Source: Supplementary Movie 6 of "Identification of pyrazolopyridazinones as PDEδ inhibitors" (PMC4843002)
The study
PDEδ is a prenyl-binding protein that helps keep Ras proteins at the plasma membrane. The authors compare two compounds aimed at its prenyl-binding pocket, the older Deltarasin and the newer Deltazinone 1, and PDEδ knockdown, in human pancreatic cancer cell lines that earlier work classed as dependent on or independent of oncogenic KRas.

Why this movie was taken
It is one of six long-term time-lapse movies accompanying impedance-based growth measurements; the set covers two cell lines, each given DMSO, Deltarasin or Deltazinone 1. Here the cells are Panc-Tu-I (KRas G12V, classed as KRas-dependent), given 10 µM Deltazinone 1 immediately before the movie starts. Single panel, greyscale; no fluorescent marker is mentioned and the image looks like transmitted light. The printed clock runs from 00:00 to 71:00 over 72 frames, about one frame per hour, for a stated 72 h. No scale is given. The frames carry no label for cell line or treatment; these come from the caption.

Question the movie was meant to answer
How do the number, shape and survival of Panc-Tu-I cells develop over three days with 10 µM Deltazinone 1?

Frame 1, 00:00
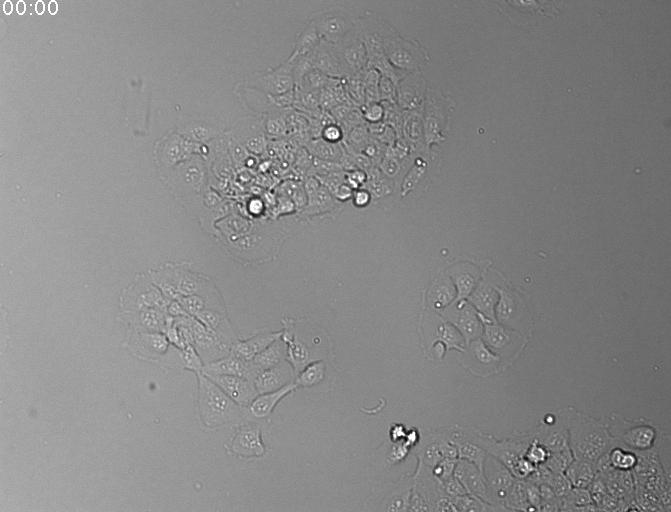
These Panc-Tu-I cells are pancreatic carcinoma cells that grow as epithelial islands, and their proliferation is classed as dependent on KRas G12V, which stays largely GTP-bound. From other work, KRas signals productively only at the plasma membrane, where its farnesyl tail and basic stretch hold it. Molecules that leak onto internal membranes are picked up by PDEδ, which shields the farnesyl group; Arl2-GTP then releases them, and recycling endosomes return them to the surface. Deltazinone 1 occupies the prenyl pocket, so KRas should gradually spread over endomembranes and its growth signalling should weaken. This movie can show only the consequences for cell number, shape and survival, not KRas itself.

The drug has only just been added, so this is essentially the baseline. Most cells are well attached and spread, with nucleoli visible in their nuclei, and they are packed into several separate islands. Cells at the island margins extend broad, thin lamellae onto bare substrate, leaving ample room for growth. The large upper island and the lower one also carry rounded, refractile cells and clumped, probably dead material. Some smooth spheres could be mitotic cells, others dying ones; a single frame cannot separate them. Because they are present at the start, they cannot reasonably be credited to the compound.

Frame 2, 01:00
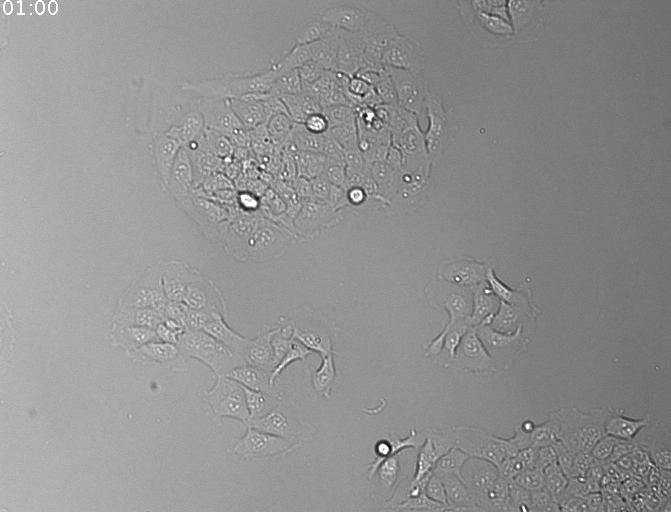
Within the first hour the Panc-Tu-I cells stay attached and motile, remodelling their edges without obvious mass rounding or loss. The small right-hand island, previously ringed by a smooth, broad lamella, now has several narrow, pointed cells with concave sides, so its cells have partly contracted or changed neighbours. In contrast, one cell at the upper left margin of the large island extends a long, thin protrusion over bare substrate. Such shape changes reflect shifting actin protrusion, actomyosin tension and adhesion, and could simply be normal motility or a response to handling and compound addition. They cannot be assigned to PDEδ inhibition.

Several refractile clumps in the lower island are no longer in place, probably because dead material detached, though respreading is possible. Some bright cells remain in the large island, where a new irregular cluster may be a dying cell. Beside it a rounded cell carries a pale bar like a metaphase plate, so mitosis is probably under way, but a single hourly step cannot show a division.

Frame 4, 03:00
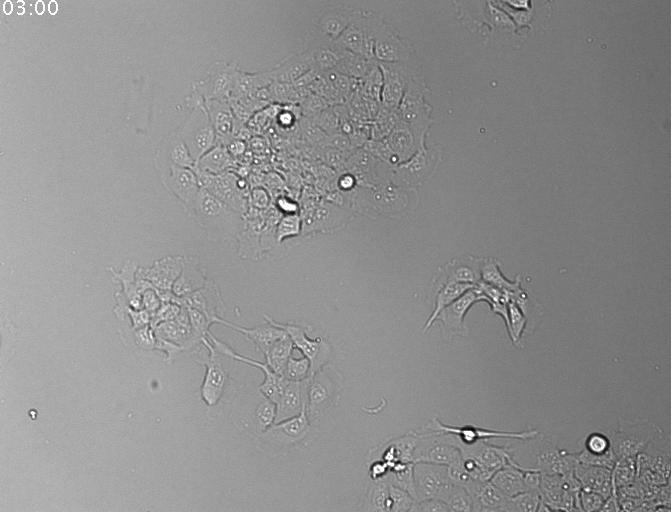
The Panc-Tu-I cells keep pulling on one another and migrating, and this now reshapes whole islands without visible widespread loss. In the lower left island, the broad bridge between its two halves narrows to a neck by 02:00 and then to thin, taut tethers: the groups move apart while a few junctions still hold. The small right-hand island first gathers into a rosette, then opens into an arch with contracted cells at its centre. Actomyosin pull against cadherin junctions and substrate adhesions probably drives both. The large island's long protrusion has been replaced by broader lamella, so it was transient. Such speed fits ordinary motility at least as well as altered KRas signalling.

Two or three refractile bodies there persist for hours, favouring dying or dead cells over normal mitosis. The irregular cluster I suspected was dying is gone by 02:00, so its fate is unresolved. A large, newly rounded cell on the lower island could be entering mitosis or dying.

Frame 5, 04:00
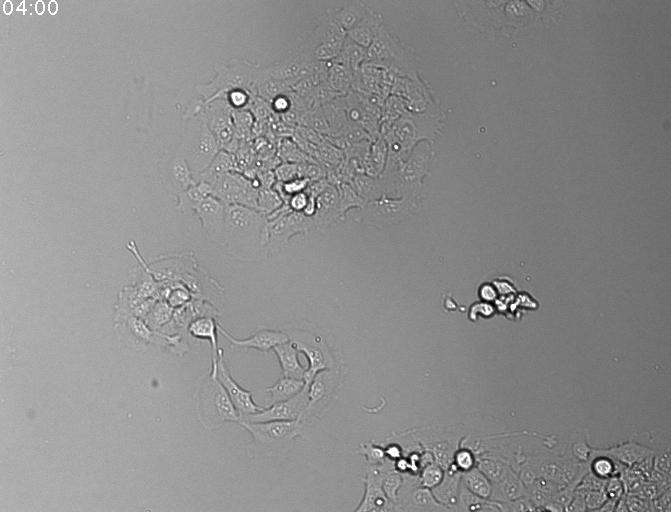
The small right-hand island's cells have lost their spread contact with the substrate: within one hour its arch of stretched cells collapses into a clump of rounded, refractile bodies, leaving one small cell or fragment behind. Actomyosin tension, already visible in the concave edges, probably overcame the substrate adhesions, and cells still joined by junctions were pulled in together. This could be the start of death, but retraction alone can reverse: the cells at the top edge, sharply contracted at 03:00, now look flatter. Respreading or lasting fragmentation will decide. Because neighbouring islands remain spread, a uniform toxic effect of Deltazinone 1 is unlikely, though a patchy one is possible.

A cell at the large island's upper left margin has also rounded up, keeping retraction fibres to its old footprint, as cells do on entering mitosis. The spindle cell on the lower island has probably rounded up too, leaving a thin beaded retraction fibre. The large rounded cell there remains round, so mitosis or death is still open. At lower left, the two groups remain linked through a compact cell, while the lower group opens into a ring; separation is not complete.

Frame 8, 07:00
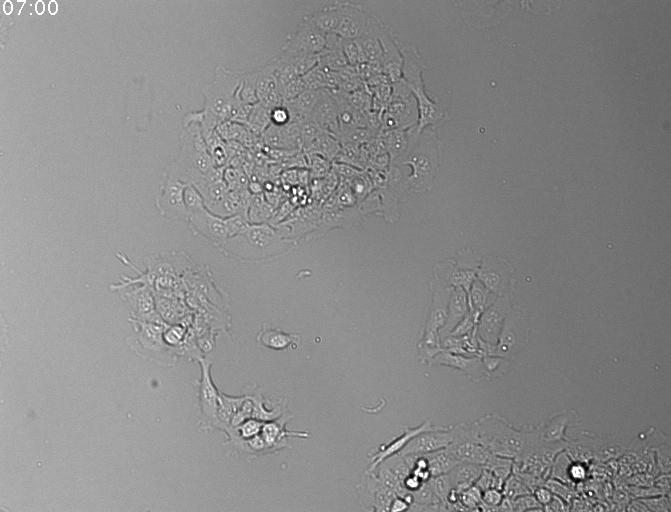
The right-hand island's collapse was a reversible loss of adhesion, not death. By 05:00 the clump has flattened into a dome with a thin lamella, and by 07:00 its cells are broadly spread with clear nuclei and nucleoli. Recovery this fast needs intact membranes, energy and actin-driven protrusion, with integrin adhesions presumably re-forming as tension eases. A small island in the companion DMSO movie balls up and respreads in the same way, so this needs no drug. The outlying body probably was a living cell: it becomes spindle-shaped and reaches the island's edge at 06:00.

Cells are dividing. The cell that rounded at the large island's margin is two elongated halves at 05:00 and has flattened by 06:00, and a rounded cell in the lower left ring shows a metaphase-like bar at 06:00. A barred cell in the upper left group at 07:00 is probably mitotic too.

The lower left groups do separate by 05:00. The lower ring breaks open, sheds a single cell that is isolated by 07:00, then contracts, while one elongated cell reaches back to the upper group. Junctions are evidently being broken and probably remade.

In the large island, a compact bright cell becomes a cluster of granules between 06:00 and 07:00, suggesting apoptosis, which cannot be credited to Deltazinone 1.

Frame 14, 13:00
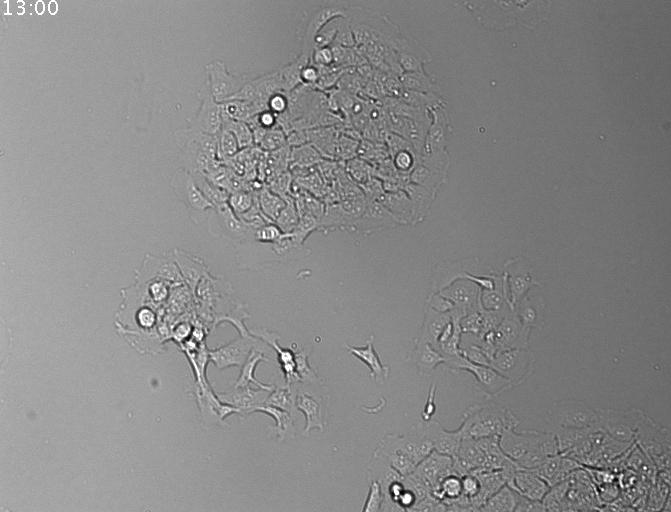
The Panc-Tu-I cells remain adherent and dynamic, showing no island-wide death at 13 h. At lower left the two groups reconnect: a rounded cell sits in the gap at 08:00, and spread cells fill it by 09:00. From 11:00, tension draws this sheet into taut strands around an opening, and a lone spindle cell appears nearby at 13:00, probably released from it. Junctions seem to be repeatedly made and pulled apart. The cells at the top edge ball up at 10:00–11:00, then respread by 12:00, a second reversible detachment. A small refractile spindle cell also appears between the right and lower islands from 11:00, its origin unclear.

Some cells are probably dividing: rounded cells on the large island's lower margin show bars at 10:00 and 13:00 resembling aligned or separating chromosomes, and a close pair present at 10:00 is gone by 11:00, perhaps daughters flattening. More round cells are present at 13:00, but mitotic delay or death could contribute.

Others fail. The large cell on the lower island that rounded at 03:00 stays round to 12:00 and gives way to granules at 13:00, so it probably died after prolonged rounding, perhaps a failed mitosis. The granular cluster in the large island is gone, with no gap in the sheet, so it was shed or engulfed.

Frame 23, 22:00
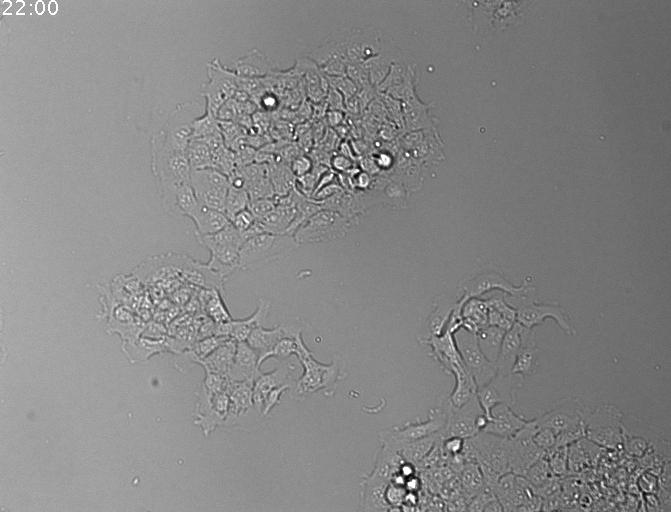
Panc-Tu-I cells still enter and complete division between 13 and 22 h, so Deltazinone 1 has not imposed a general mitotic block. Most of the cells that were round at 13:00 have flattened by 18:00, including those in the upper left group, which favours mitosis over the delay or death I left open. Bars resembling metaphase plates appear in the large island at 14:00, 19:00 and 22:00. Covered area has risen since the start by only about 15–30%, whereas in the companion DMSO movie it rises by about 80% or more in the same time. Net spreading is therefore already slower here, although area does not give the rate of mitotic entry.

A minority fare worse: one round cell on the large island's right side stays round for nine hours and becomes smaller and brighter, suggesting failed mitosis or death, and the refractile cluster in the lower island persists, probably dead cells.

Migration is now joining islands. The right island reaches the lower one by 18:00, and the upper left group nearly touches the large island at 22:00. A contracted patch in the large island at 20:00 largely relaxes by 22:00 as another forms elsewhere, so tension remains local and reversible.

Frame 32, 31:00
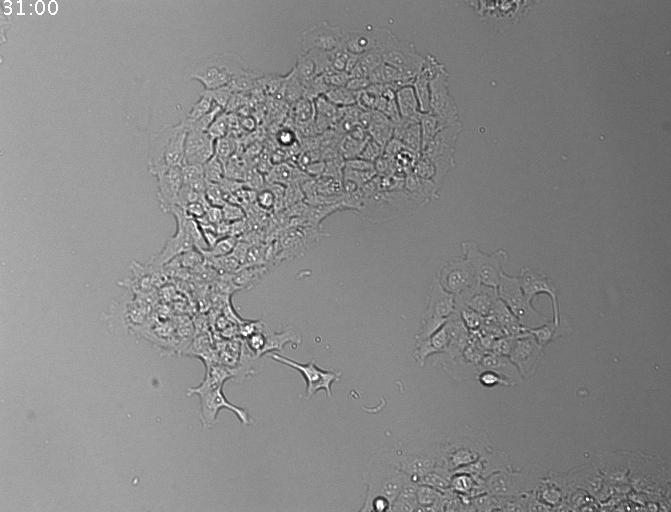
Panc-Tu-I cells remain motile enough both to merge and to break up islands. The upper left group's narrow contact with the large island, present by 24:00, widens into continuous epithelium by 31:00, probably as lamellae overlap and cadherin junctions form. The right island's union with the lower one, by contrast, was temporary: cells thin into long tethers at 25:00, part by 26:00, and the island regathers into a compact, spread colony. A cell at the large island's upper left corner also appears to break free by 26:00 and migrates away.

Division continues: a barred round cell in the right island at 28:00 has flattened by 30:00, and at lower left a round cell at 30:00 is replaced by a close pair, probably daughters.

The long-rounded cell on the large island's right side breaks into granules after 25:00, favouring death, probably apoptosis. The lower refractile cluster mostly leaves the field as its island draws back, so its fate is unknown. Neither outcome can be attributed to Deltazinone 1.

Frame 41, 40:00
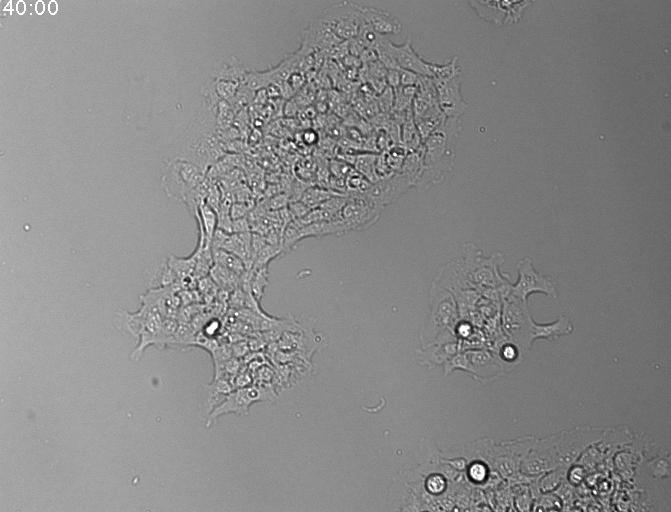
The union of the upper left group with the large island holds for these nine hours, although its neck is drawn into taut concave arcs, so its junctions, probably cadherin-based, are bearing the tension. The outlying spindle cell, held to the group by a long tether at 31:00, is drawn back in by 32:00, and the ragged protrusions there fill in as a compact, spread tongue. The islands wholly in view now cover about a fifth more substrate than at the start.

Cells still divide at 36 h: a barred round cell in that tongue and a bright pair beside it, probably separating daughters, have both flattened by 37:00. In the right island, rounding increases from 37:00, with three round cells at 38:00 and two at 40:00. Mitosis, transient detachment or early death could explain this; one marginal cell is round at 34:00–36:00 but spindle-shaped by 37:00, so rounding there can be reversible.

The large island's refractile body persists throughout, favouring a dead cell lodged on the sheet. A bright, bilobed cell at lower left and the large round cells in the lower island remain unresolved. There is still no general die-off under Deltazinone 1.

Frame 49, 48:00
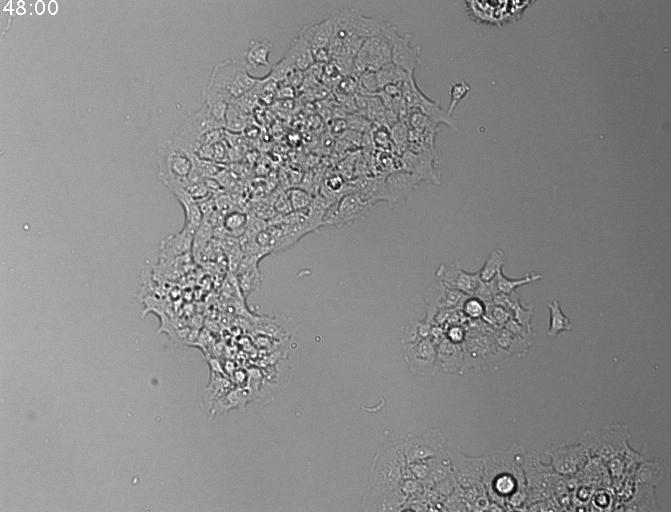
Panc-Tu-I cells still divide two days into Deltazinone 1. In the lower island, the left-hand round cell I left unresolved becomes lobed at 41:00 and has given way to spread cells by 43:00, favouring cytokinesis. A round cell in the right island becomes a close pair at 41:00 and has flattened by 42:00, and a pair at the large island's right margin at 45:00 is gone by 47:00. Others do not resolve: the right island's second round cell and the lower island's large one both stay round for all eight hours, suggesting mitotic arrest or death.

The union at the neck is strengthening: its cells spread into a broader, smoother bridge while the lower left lobes draw in. By 47:00–48:00 those lobes hold many small refractile bodies, and dark-rimmed granules multiply across the large island. Actomyosin contraction probably thickens the sheet, but vacuolation or early death could look similar. Sheets in the companion DMSO movie stay flat and smooth at this age, so culture time alone does not explain it. The top-edge cells are contracted from about 43:00 without recovery, longer than before. The right island's marginal cell breaks away by 42:00, is tethered again at 46:00 and loses the tether by 48:00.

The large island's refractile body loosens into fragments, supporting cell death.

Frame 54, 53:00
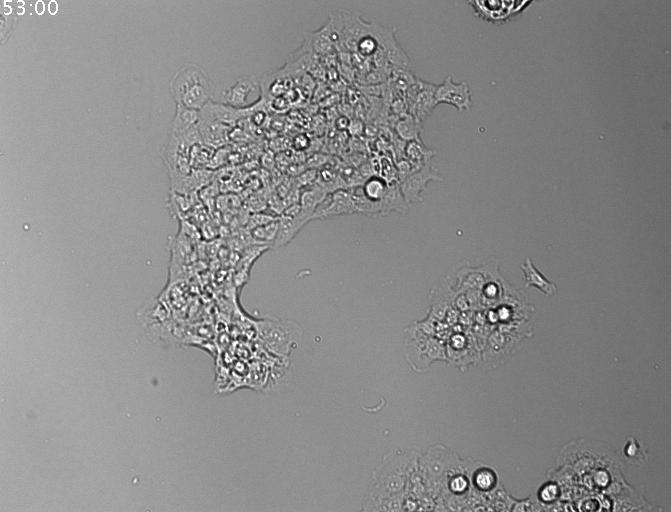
Panc-Tu-I cells still reach mitosis around 49 h: a rounding cell above the neck shows a metaphase-like bar at 49:00 and has flattened by 50:00. More cells are round by 53:00, however, at the large island's top and lower margins, in the right island (including a close pair, possibly daughters) and in the lower island. Mitosis, failing adhesion and early death are all possible; the rounding seen at 13:00 mostly reversed, so the next hours should discriminate.

The lower island's long-rounded cell is still round at 53:00, some 15 hours after it was first seen, far beyond an ordinary mitosis; a smaller barred cell has now rounded beside it and may be entering division. In the right island one of the bright cells has likewise stayed round since about 40:00. Mitotic arrest or slow death fits both.

The upper of the two lower-left lobes flattens into the neck, supporting contraction rather than death there; the lower lobe remains compact. The islands wholly in view begin to lose ground, shrinking by about 7% in five hours. The right island's outlying cell balls up at 49:00 and respreads by 50:00, while a single cell rejoins the large island's right margin. The top-edge cells remain contracted, now for about ten hours.

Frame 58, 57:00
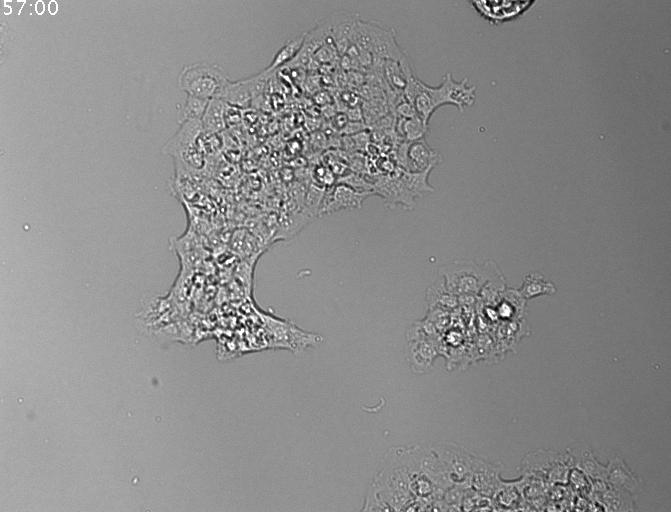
Most Panc-Tu-I cells that were round at 53 h regain spread contact quickly, favouring mitotic exit over failing adhesion or early death. The large island's lower-margin cell flattens by 54:00; its top cell is joined by a second round cell at 54:00, and both flatten by 55:00. In the lower island the small barred cell is gone by 54:00, consistent with division. Its long-rounded neighbour stays round to 54:00 and only then settles, as one large, flattened cell at 55:00 with no obvious daughters. After about 16 hours of rounding this resembles slippage out of mitotic arrest, but without a chromosome marker that is a guess. Detachment elsewhere is not excluded, since a rounded body appears transiently on bare substrate at 55:00.

In the right island one cell flattens, but the close pair stays bright for four hours, so it need not be dividing; the third bright cell has now been round for some 17 hours, making ordinary mitosis untenable. A coarse granular patch persists at the large island's right side and a refractile cluster appears nearby by 57:00, either vacuolated or dying cells.

The right island's outlier rejoins at 57:00. The lower-left lobe extends a pointed protrusion while its centre contracts further, and the top-edge cells remain contracted.

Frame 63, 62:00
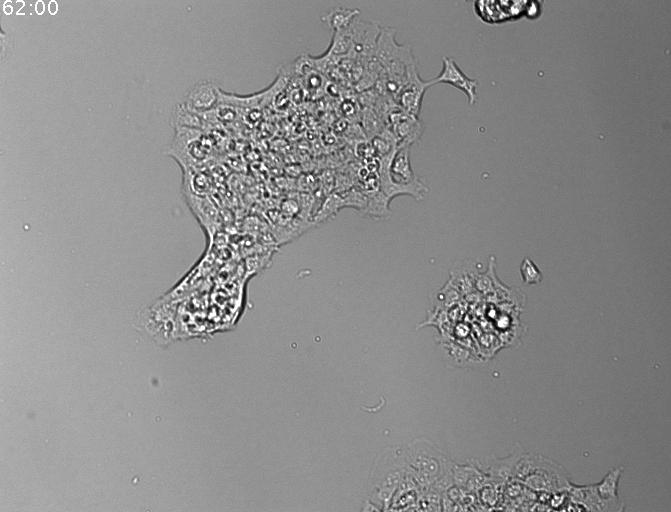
The lower-left Panc-Tu-I cells are shortening the sheet they occupy without leaving it. Their pointed protrusion withdraws over several hours and is lost by 62:00, when the lobe pulls quickly into a thick stalk with smooth, taut edges. Actomyosin tension has probably outrun substrate adhesion there while junctions to the large island hold. Retraction is now general: the islands wholly in view lose about a tenth of their covered area in these five hours. This supports contraction, but the granular interiors could still include stressed or vacuolated cells.

Elsewhere cells stay motile: a spindle cell crawls along the large island's upper margin to its tip, while a right-hand marginal cell is drawn out onto a thin tether. The right island's outlier detaches again by 58:00 and remains alone.

In the large island, the refractile cluster disperses by 60:00, its fate unclear, whereas the granular patch resolves into rounded compartments, either large vacuoles or apoptotic bodies. The right island's bright pair has persisted about nine hours and its third bright cell about 22, far too long for ordinary mitosis. The top-edge cells, contracted for some 19 hours, bulge out a rounded body at 61:00, suggesting blebbing or extrusion. Visible death remains local, and its link to Deltazinone 1 is unproven.

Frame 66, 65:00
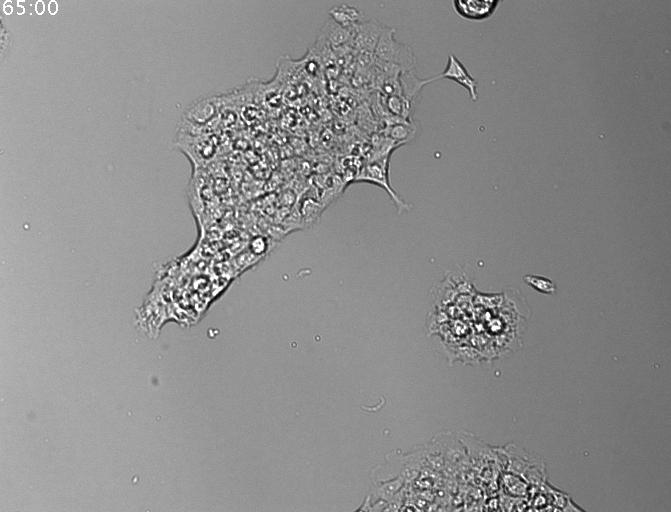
The lower-left Panc-Tu-I cells are regaining purchase on the substrate: the stalk keeps narrowing to 64:00, then by 65:00 pushes ragged lamellae from its outer side and tip, and its crowded interior loosens. Adhesion and actin protrusion are probably catching up with contraction, which argues against wholesale death there. One bright round cell appears at its base at 65:00, possibly mitotic, and small refractile bodies lie beside the tip, either shed fragments or drifting debris.

Tension is shifting rather than fading. Cells fill the large island's concave upper margin by 65:00, while its right corner is drawn into deep arcs ending in a thin tether. The granular patch there compacts, still compatible with apoptotic bodies or vacuoles.

The top-edge cells round into a smooth ball by 64:00 and shift position, suggesting weak adhesion; earlier respreading now looks less likely to repeat, but death is unproven. The right island's bright cells persist, at least one becoming more irregular, while its lamella stays spread.

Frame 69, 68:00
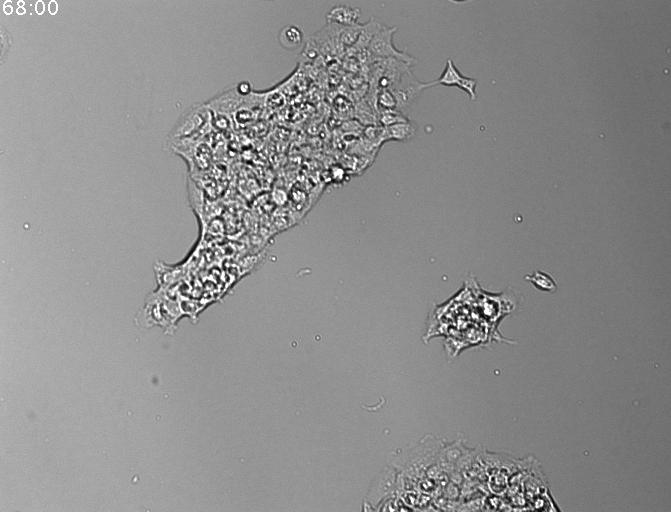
The right island's Panc-Tu-I cells are again losing spread contact: the lower margin bows inward at 66:00, and by 68:00 the lamella has shrunk to short spikes around a dense, refractile clump. Actomyosin tension has probably overcome weakened adhesions, as in the reversible collapse at 04:00, but this one follows long persistence of bright, irregular cells, so recovery is less certain. Only respreading would distinguish contraction from death.

The large island pushes out a small refractile sphere through its upper margin: it lay inside the sheet to 65:00, sits just outside at 66:00, and then slides along a smooth concave edge. This looks like extrusion of a dead or dying cell, with the epithelium closing behind it. At the right corner, the tethered cell is progressively reeled in and the outline smooths by 68:00. The granular patch beside it becomes a compact refractile cluster with small bodies along its edge, favouring apoptotic fragmentation over simple vacuoles.

The stalk's round cell is gone by 66:00 and flatter cells line that side, consistent with mitotic exit, though detachment is possible. Ragged lamellae persist, so the stalk remains viable. The top-edge ball slips almost out of view, its fate unknown. A granular sphere newly lying beside the large island's tip is probably a detached, dying cell of uncertain origin.

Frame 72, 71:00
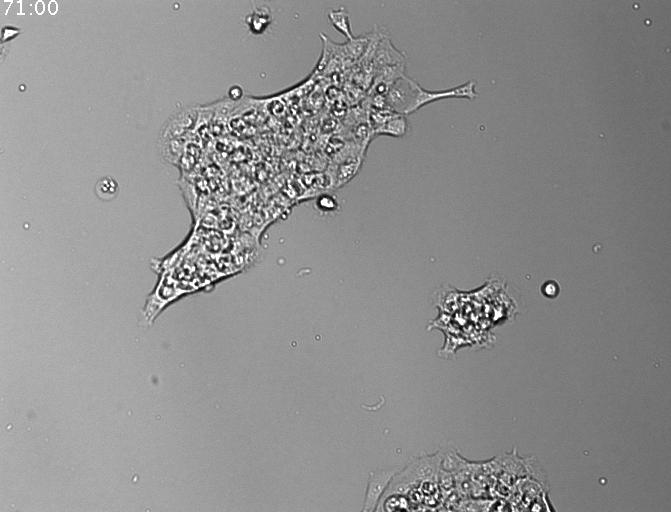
At the large island's right margin, the Panc-Tu-I epithelium expels the compact refractile cluster, its second extrusion in a few hours. By 69:00 a smooth bright body sits just outside a newly concave edge, and it stays there to 71:00. This supports extrusion of a dying cell, probably driven by its neighbours' actomyosin, with the sheet staying continuous behind it.

The granular sphere glides along the upper margin and ends up well clear of the sheet at 71:00, confirming detachment and favouring death. A refractile clump appearing above the island from 70:00 may be the lost top-edge ball, but it cannot be traced.

The right island regains only ragged, partial lamellae around its dense centre, so it has not recovered as it did at 07:00. Its outlier rounds up at 71:00, which may be reversible. The stalk's tip narrows under renewed tension, while the cell tethered at upper right gains a broader bridge.

After 71 h under Deltazinone 1, most cells remain attached and death is patchy, but the islands wholly in view cover about a quarter less substrate than at the start. In the companion DMSO movie the same cell line goes from covering about a fifth of the field to about two thirds. The compound therefore probably restrains net growth and spreading, with the caution that this is one field per condition.

